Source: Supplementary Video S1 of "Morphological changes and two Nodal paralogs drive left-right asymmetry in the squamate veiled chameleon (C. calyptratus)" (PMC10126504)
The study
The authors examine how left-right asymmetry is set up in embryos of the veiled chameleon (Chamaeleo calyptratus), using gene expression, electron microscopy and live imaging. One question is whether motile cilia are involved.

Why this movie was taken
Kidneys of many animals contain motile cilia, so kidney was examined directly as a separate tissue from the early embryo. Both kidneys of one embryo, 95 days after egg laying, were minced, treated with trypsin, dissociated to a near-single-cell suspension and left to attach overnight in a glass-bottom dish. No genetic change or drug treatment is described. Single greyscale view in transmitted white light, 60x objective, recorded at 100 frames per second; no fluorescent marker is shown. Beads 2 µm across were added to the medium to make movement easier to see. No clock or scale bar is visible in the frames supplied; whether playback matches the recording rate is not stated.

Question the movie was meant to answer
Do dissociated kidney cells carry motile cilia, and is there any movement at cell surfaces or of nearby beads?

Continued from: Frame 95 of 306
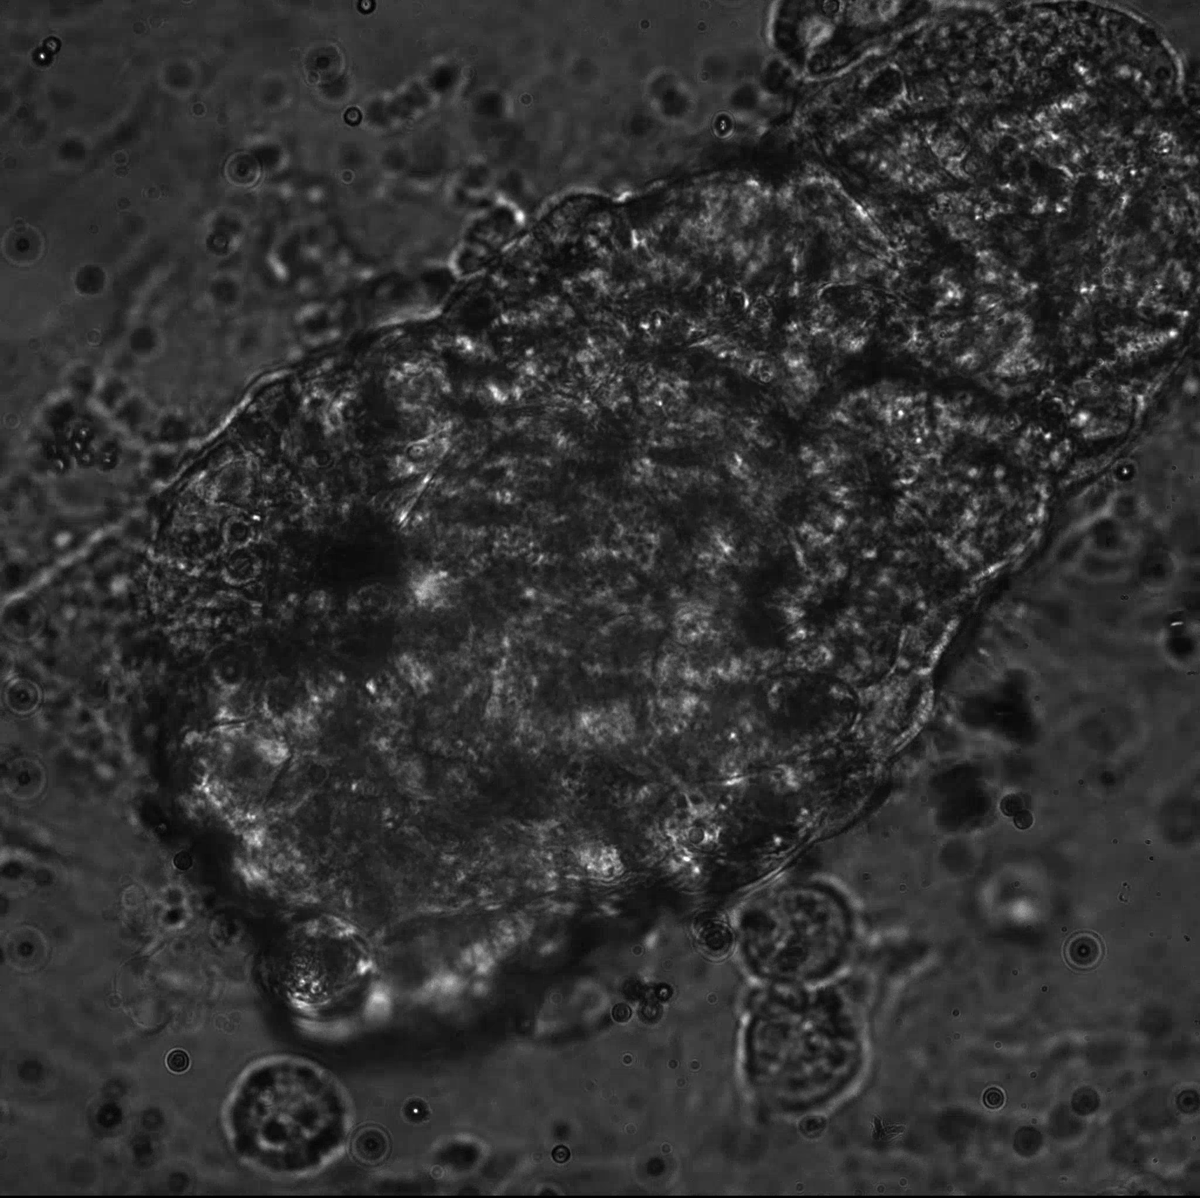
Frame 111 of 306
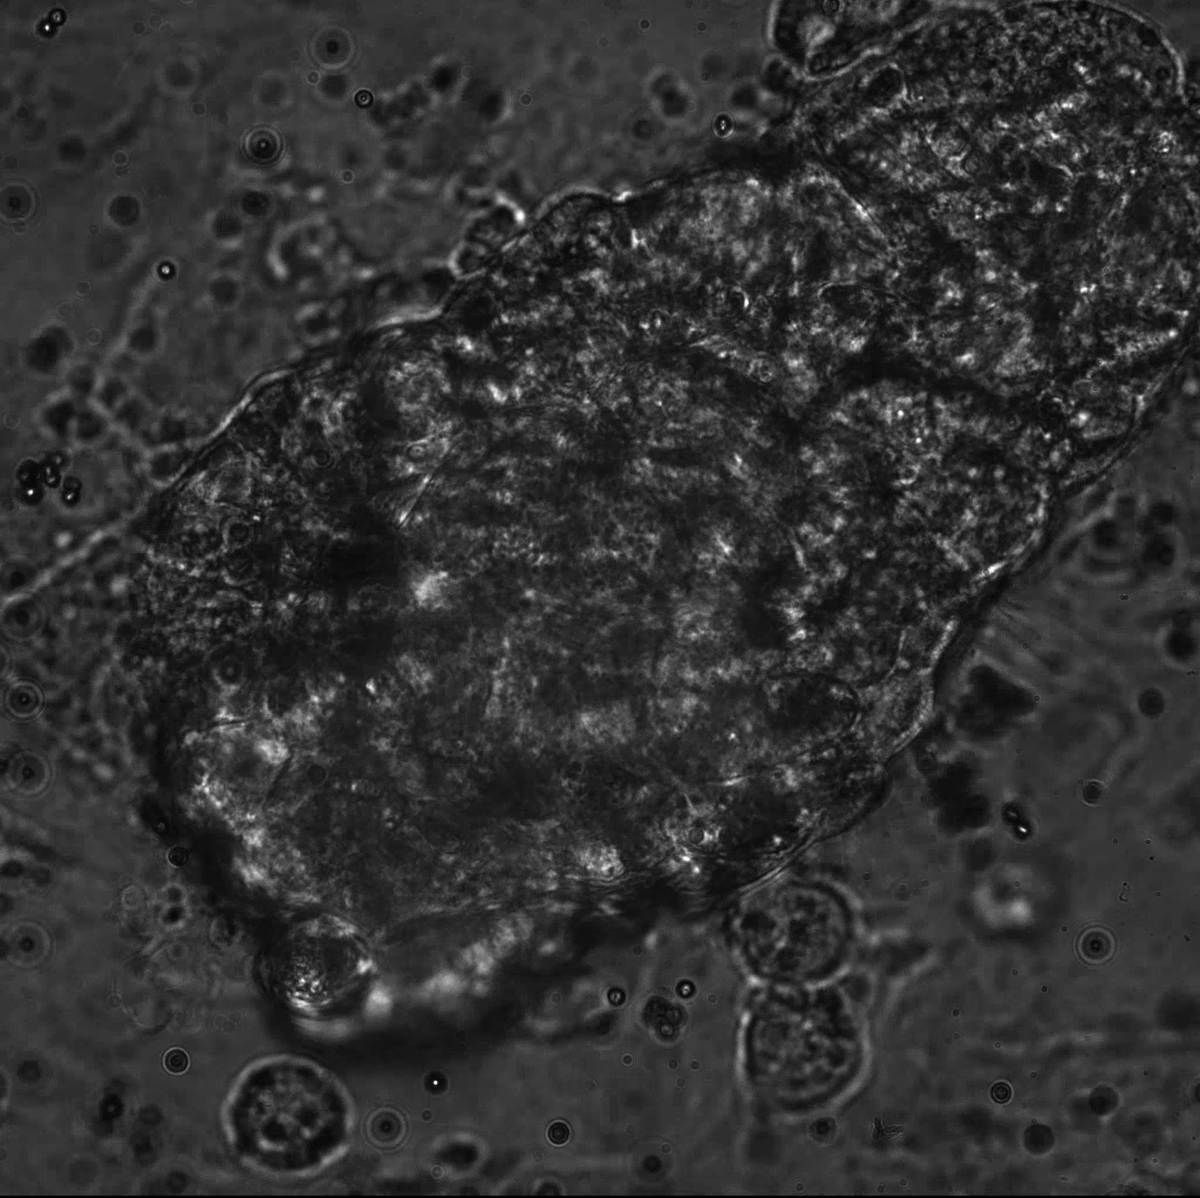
The fragment very probably has a second site of ciliary activity, on the flank opposite the tuft. Thin curved lines flash beside the border there in single exposures, in the same place as before, although they are less clear than the tuft. A bead clump off that side moves outward by about two and a half bead diameters over six exposures, then turns and partly swings back. It sharpens into focus as it goes, so it also moves in depth. Free beads farther along that side stream past in another direction by about three diameters, against less than one for beads below the fragment, so chamber drift cannot be carrying the clump. An outward push followed by a return suggests strokes from these cilia, with sticky strands perhaps restraining the load, though circulation from the known tuft could add to it.

The tuft itself again fans out straight, and its adjacent clumps keep turning in place, so pumping there continues. The rounded cells stay still.

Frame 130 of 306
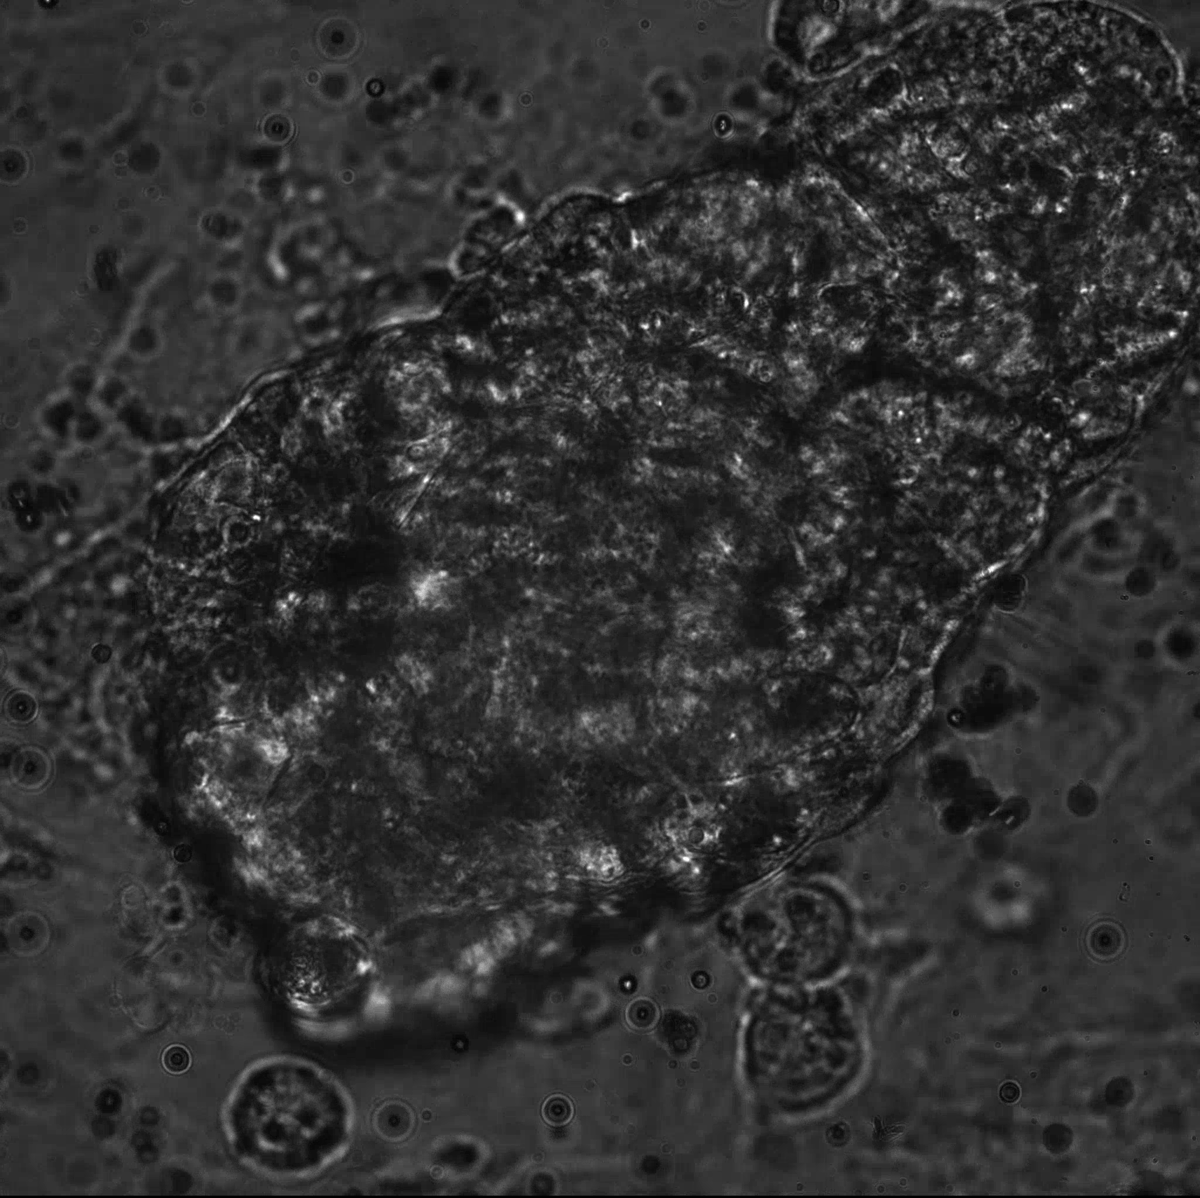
The cilia appear to draw fluid, and the beads in it, right up to the cell surface. By the end of this interval a bead, probably two touching, sits against the border at the tuft's base, where none was visible nine exposures earlier. Another comes into focus between the flank and the clumps and creeps about two diameters toward the tuft. The shafts fan, fade and fan again beside them, so beating continues, though its frequency still cannot be read.

The flow also runs in depth: a bead beyond the lower clump passes through focus but barely moves sideways. The clumps keep turning without leaving, still consistent with tethering.

Off the opposite flank, the bead clump becomes streaked and then sinks into a dark blur while the cells stay crisp, so it moved fast within one exposure. Free beads along that side also travel several times faster than those below the fragment. This supports a second active site, although its cilia are not clear at the border in these frames. Most distant beads only share the slow drift, and the rounded cells remain in place.

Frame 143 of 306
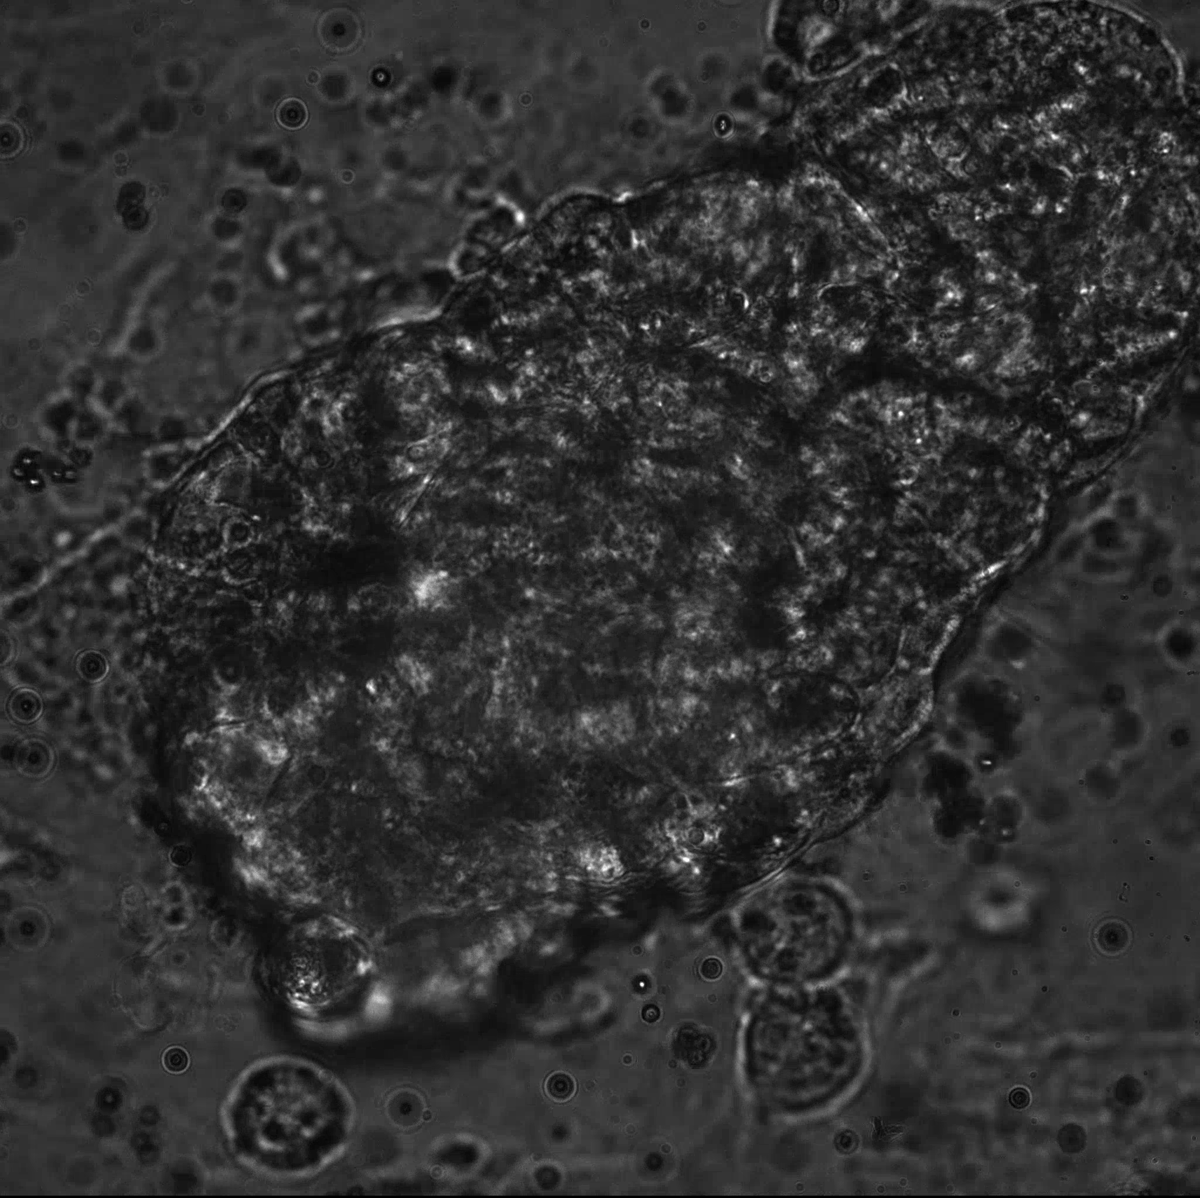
Cilia on the flank opposite the tuft are probably beating too: a thin curved line stands against the border there in one exposure and is absent in those around it. The bead clump facing it travels about one and a half diameters along the flank over these seven exposures. It smears in one of them and is sharp before and after, then mainly turns in place. Two beads lower down beside the same flank hardly move. Such a local, uneven motion does not fit steady drift, and intermittent strokes from cilia fit better.

At the tuft, the bead that had reached its base no longer sits in focus there. A blurred body now lies slightly off the border, possibly the same bead, so that contact was probably transient. The splayed shafts are not resolved in the current frame, as in earlier folded phases, while the adjacent clumps keep turning. The fragment and rounded cells stay still.

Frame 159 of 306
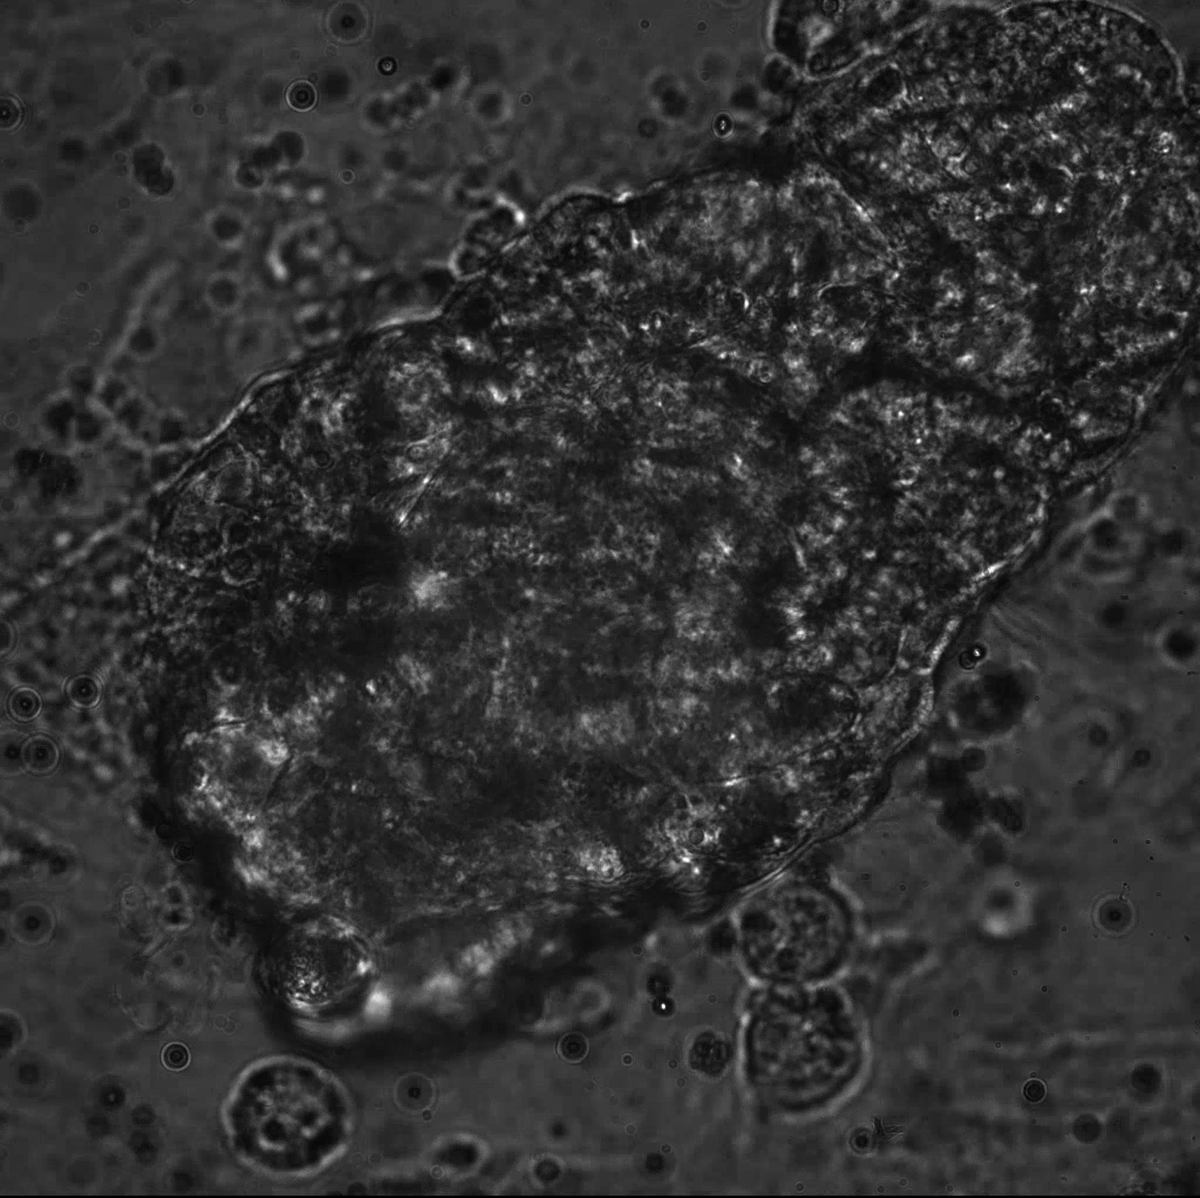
The tuft is still beating, and beads drawn to its base can stay there despite the surrounding flow. A blurred body just off the border shifts about one bead diameter toward the tissue, then sharpens into a bead pair beside the tuft. For the last four exposures this pair pivots but hardly travels. I called such contact transient, but some beads evidently linger, held by sticky material or caught in slow flow beneath the strokes.

The lower clump rocks in depth, bringing different beads into bright focus in many of these exposures while the shafts splay and fold beside it. The cilia may drive this rocking, directly or through fluid, but no shared rhythm can be read from these frames, so neither the clump nor the tuft gives a beat rate.

Off the opposite flank, the clump smears and then sinks out of focus, compatible with local forcing there. The rounded cells stay still.

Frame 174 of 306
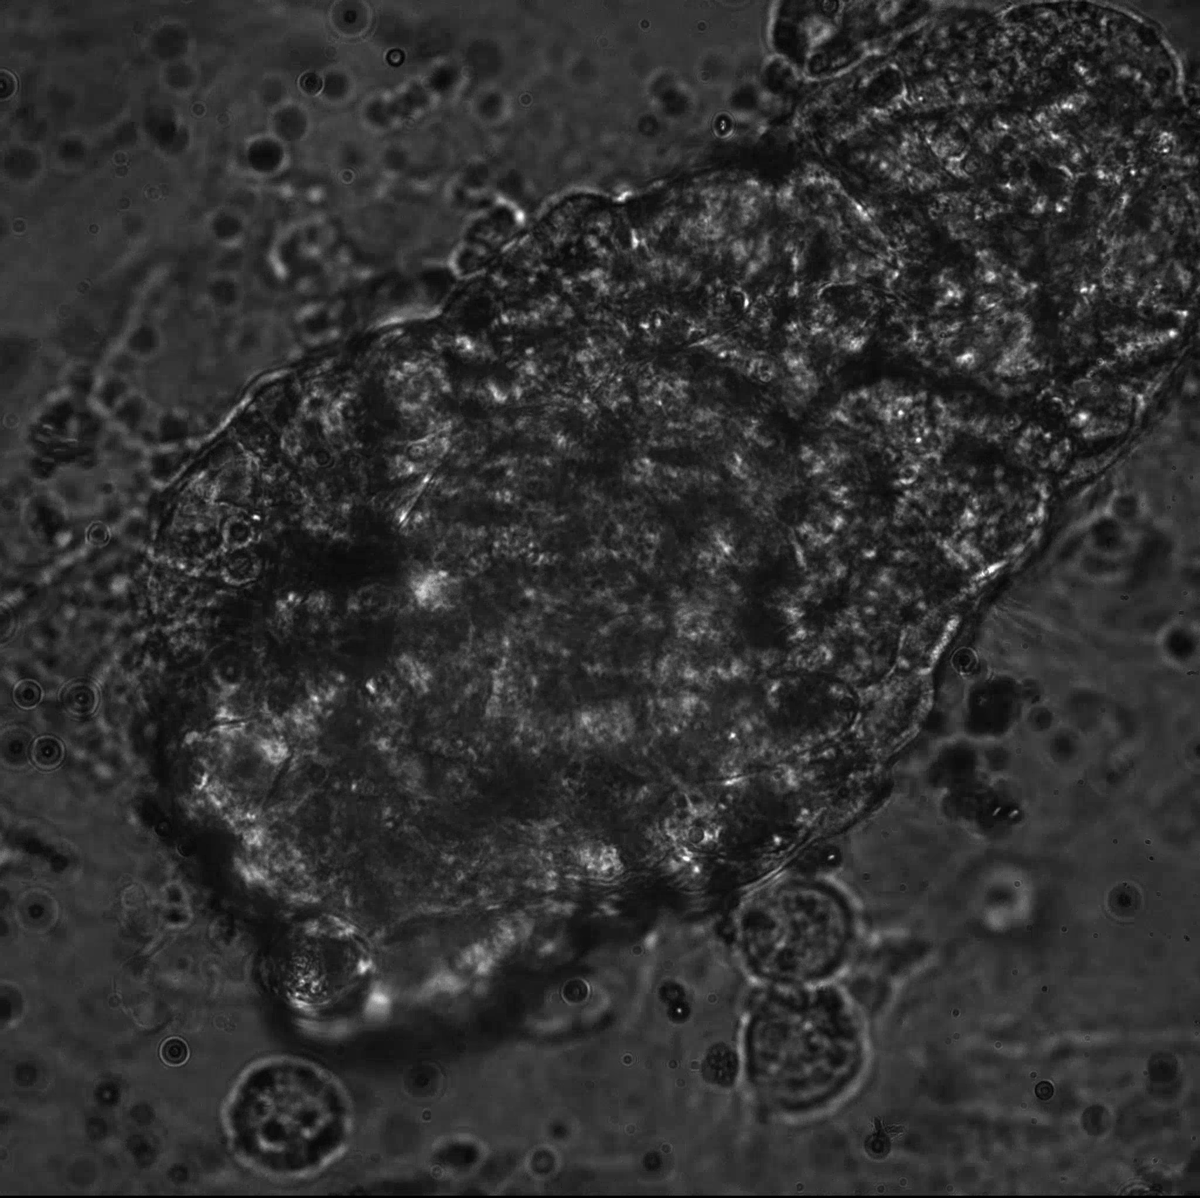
The cilia are visibly curving through their stroke, the clearest sign so far that the axonemes bend rather than the tuft swinging as a stiff brush. Shafts that are long and splayed become arched by the very next exposure, about 0.01 s later if exposures were consecutive, and are splayed again in the one after, with their bases fixed on the border. So much change in one step means the beat is too fast for this sampling to measure.

The bead pair at the tuft's base blurs and sharpens almost where it was. Remaining there despite strong strokes favours sticking over slow flow alone. The adjacent clumps keep rocking in depth without leaving.

Off the opposite flank, the clump rises into focus, shifts one to two bead diameters and looks smeared, which again suggests local, intermittent forcing. A short straight line flashes beside the border there, probably a cilium or a few. Below the fragment, beads mostly drift modestly, and the rounded cells stay still.

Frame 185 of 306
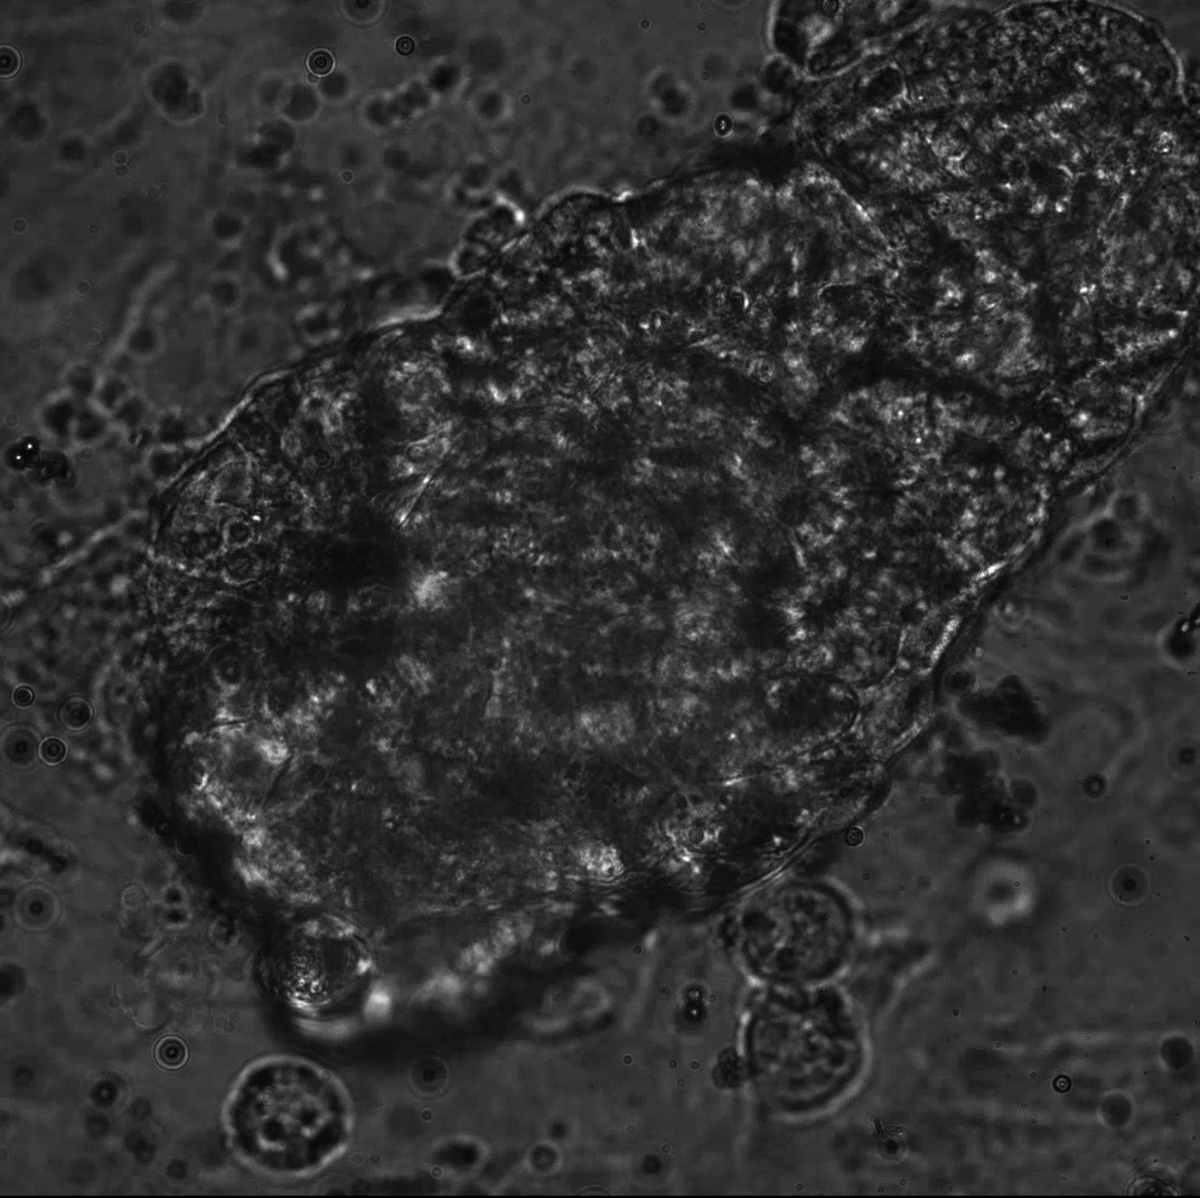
The cilia keep stroking, and each stroke keeps moving the nearby beads in depth. The tuft is splayed at the start, shortens, splays again, then folds to a bright blur at the border, all within six exposures.

The bead pair at the tuft's base turns and changes focus for most of the interval, then is no longer sharp there; a dark body slightly farther along the border may be the same pair. Its hold is therefore weaker than I suggested last time. Beside the tuft, the upper clump swings from compact to elongated but remains captive. Farther out, a bead passes through focus with little sideways travel, while another creeps a diameter or more along the flank toward the tuft, as expected if fluid is drawn along the cell surface.

Off the opposite flank, long thin lines stand against the border for one exposure and then vanish, as cilia sweeping through focus would. The clump there swings about a diameter each way and sharpens. The rounded cells stay still.

